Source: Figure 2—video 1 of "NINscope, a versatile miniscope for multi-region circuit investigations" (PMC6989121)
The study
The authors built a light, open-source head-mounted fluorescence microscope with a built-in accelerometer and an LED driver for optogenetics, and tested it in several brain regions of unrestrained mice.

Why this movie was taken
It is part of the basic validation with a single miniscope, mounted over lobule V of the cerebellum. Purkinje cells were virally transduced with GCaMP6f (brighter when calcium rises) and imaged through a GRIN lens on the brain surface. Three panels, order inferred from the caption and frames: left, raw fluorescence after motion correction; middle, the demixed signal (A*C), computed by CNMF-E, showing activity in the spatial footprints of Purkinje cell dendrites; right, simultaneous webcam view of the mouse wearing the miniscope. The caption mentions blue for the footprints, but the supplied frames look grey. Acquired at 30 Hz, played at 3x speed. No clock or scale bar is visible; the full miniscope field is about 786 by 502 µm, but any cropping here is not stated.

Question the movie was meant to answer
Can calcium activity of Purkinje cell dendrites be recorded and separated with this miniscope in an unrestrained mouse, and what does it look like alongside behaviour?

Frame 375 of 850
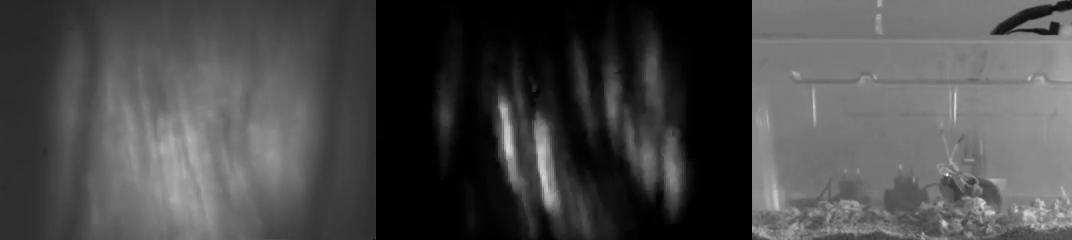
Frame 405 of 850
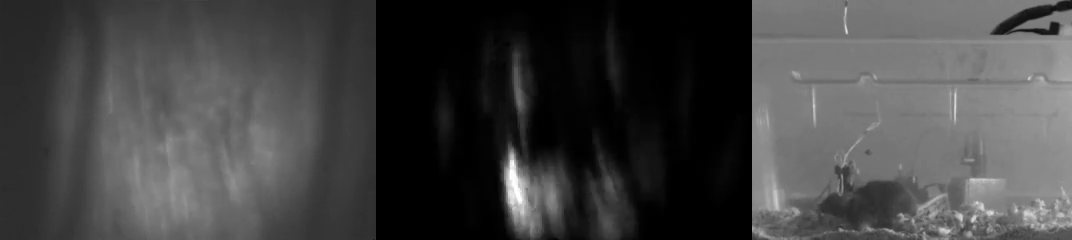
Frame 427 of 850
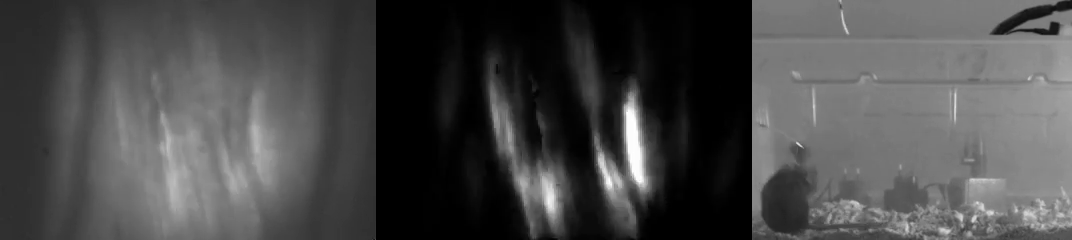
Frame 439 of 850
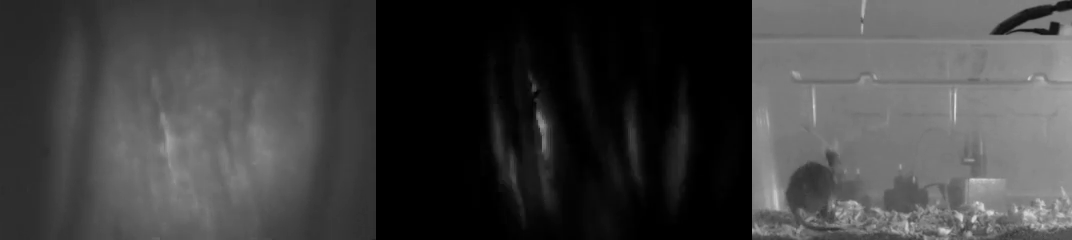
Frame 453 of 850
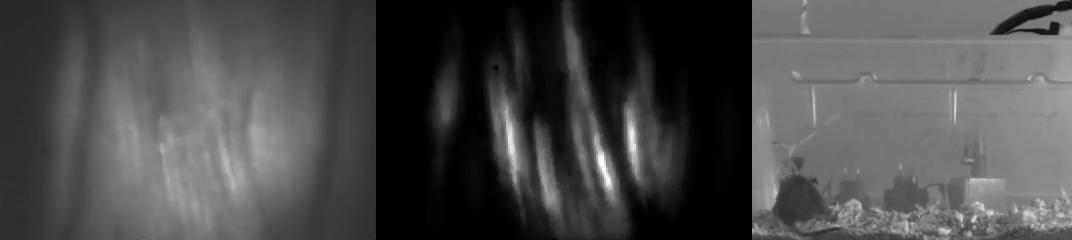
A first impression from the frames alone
A recurring group joins the lateral tree to the lower cluster and skips the slanted trees between them. Frames show: at 340, 630 and 776 the lateral tree is lit together with lower-cluster or adjoining lower trees, while the slanted dendrites between them stay nearly dark. At 25, 194, 267 and 515 the slanted dendrite is lit with lower trees of varying strength, while the lateral tree is dark or weak. At 427 and 453 both sides are lit. Established: Purkinje synchrony usually falls with mediolateral distance and follows parasagittal zones. Inference: lower-cluster cells may switch between two partner sets, so olivary groups may interdigitate instead of forming contiguous bands. Light spread between neighbouring footprints should not skip the tree in the middle, so this is harder to explain by leakage than ordinary neighbour synchrony. The membership of the lower cluster is not identical in every frame, and some coincidences could be chance.

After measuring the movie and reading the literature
The dendrite-skipping group occurs no more than chance
In 9 of 64 firing events a side dendrite of the mouse cerebellum lights with a lower cluster while the two main dendrites between them stay silent, but random timing predicts 8 to 9 such events, so there is no evidence for a special group.

Tests that could not be run come first: full-rate original traces, other sessions of this animal and zebrin maps are unavailable, so olivary grouping itself is untested.

Purkinje dendrites light up when their climbing fibre fires, so trees that repeatedly light together may share olivary drive. The first reader saw a lateral tree join a lower cluster while slanted trees between stayed dark, and the slanted trees join the cluster at other times, suggesting interleaved olivary groups.

As pictures, 3 of 3 cited frames are described correctly. At 341 the lateral tree is 232, the cluster 107 and the main slanted tree 10. Over time only 1 of 3 is a joint rise: at 775 the cluster fires with the lateral tree dark, and at 777 the order reverses; at 629 the lateral tree is already fading.

The decisive question is whether skipping exceeds chance. It occurs in 9 of 64 lateral events, with 8.5 expected when those events are jittered in time (p 0.48). Requiring all four slanted trees to be silent gives 7 against 7.8 (p 0.68). The cluster does not alternate partners: of 65 events, 9 are with the lateral tree only, 8 with the slanted trees only, 4 with both and 44 with neither. Raw fluorescence agrees: 2 skipping events against 2.6 expected, while all four neighbour-pair controls stand far above chance. Partial correlation is -0.02.

Demixing exaggerates some gaps. In 4 of 9 skipping events a tree in the gap jumps strongly in raw fluorescence, including 341, where the demixed panel leaves it almost black; in 5 of 9 it does not.

Evidence against this reading: about five extra events would usually go unseen; a wider lower group gave p 0.02-0.06 at the strictest threshold only; undetrended raw traces of the two sites correlate at 0.32, above their shift null; the main slanted tree is truly dark at 341. In the two other Purkinje movies some distant pairs correlate more than the trees between, mostly lost after field-average removal, though single pairs keep 0.28 and 0.33.

The source paper does not report this group; Figure 3K already shows participants and non-participants interleaved, and the supplements viewed show only light power, configurations and bead motion. The nearest published result is alternating stripes in Crus I (PMC7773552), with mixed components (PMC10531405).

Verdict: the frames are real, the recurring group is not demonstrated. Chance overlap explains the counts; shared field activity and demixing are inferred contributors. This covers one animal, hand-placed regions and every second frame of a compressed video.

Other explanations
1. CNMF-E misassignment as the main cause (about 5%). For: raw in the gap steps up strongly in 4 of 9 skipping events, and raw/A*C correlate only 0.37-0.50 there against 0.82 for L. Against: it does not in 5 of 9, and Sa, the named slanted tree, follows raw well (0.86). Whether 4 of 9 exceeds what field-wide activity gives was not tested. A contributor, not the explanation.
2. Real but rare interdigitated olivary group (about 5%). For: olivary axons can branch to mediolaterally separate compartments, mainly in vermis and pars intermedia (PMC3563085). Against: no excess in demixed or raw, partial correlation near zero, slanted-plus-cluster events also no more than chance (5 against 8.3).
3. Broad movement-linked co-activation as sole cause (about 5%). For: activity clusters at frames 370-530 and all raw pairs are positively correlated. Against: it would not darken Sa. Movement itself was not measured.
4. Repeated frames or saturation (below 1%): no duplicates, 0.02% of the panel saturated.

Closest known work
PMC6989121 (source, opened): Figure 3K shows participating and non-participating dendrites interleaved; no claim of alternating partners.
PMC7773552 (opened), nearest: alternating parasagittal stripes of responsive and non-responsive Purkinje cells in Crus I matching correlated clusters; same co-active/skip/co-active geometry, but about 300 um wide, two-photon and statistically tested.
PMC10531405 (opened): several functional components share one compartment or one Purkinje cell, nearest to "one cell, two partner sets".
PMC10492837 (opened): clusters with sharp borders, overlapping by few cells, similarity falling with mediolateral distance; argues for contiguous groups.
PMC3563085 (opened): transverse olivary branching, an anatomical route for skipping.
PMC3747314 (title and abstract only): microzone synchrony.
Left as new: nothing supported by this movie.

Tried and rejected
A first local-contrast raw test found no L-C excess but also missed the neighbour pairs, so it is not counted; the later raw step test with working controls replaces it. Global regression gave raw L-C -0.29, and common-step removal gave fewer L-C events than chance (1 against 3.9); subtracting a common signal pushes pairs negative, so neither is read as avoidance. Circular shifts ignore slow bouts, so local jitter was added. Automatic regions in the main movie: strongest far pair r 0.21 against a null 95% of 0.20, partial correlation 0.02.
Needed tests that cannot be run: original traces at full frame rate, repeat sessions of this animal, zebrin mapping.

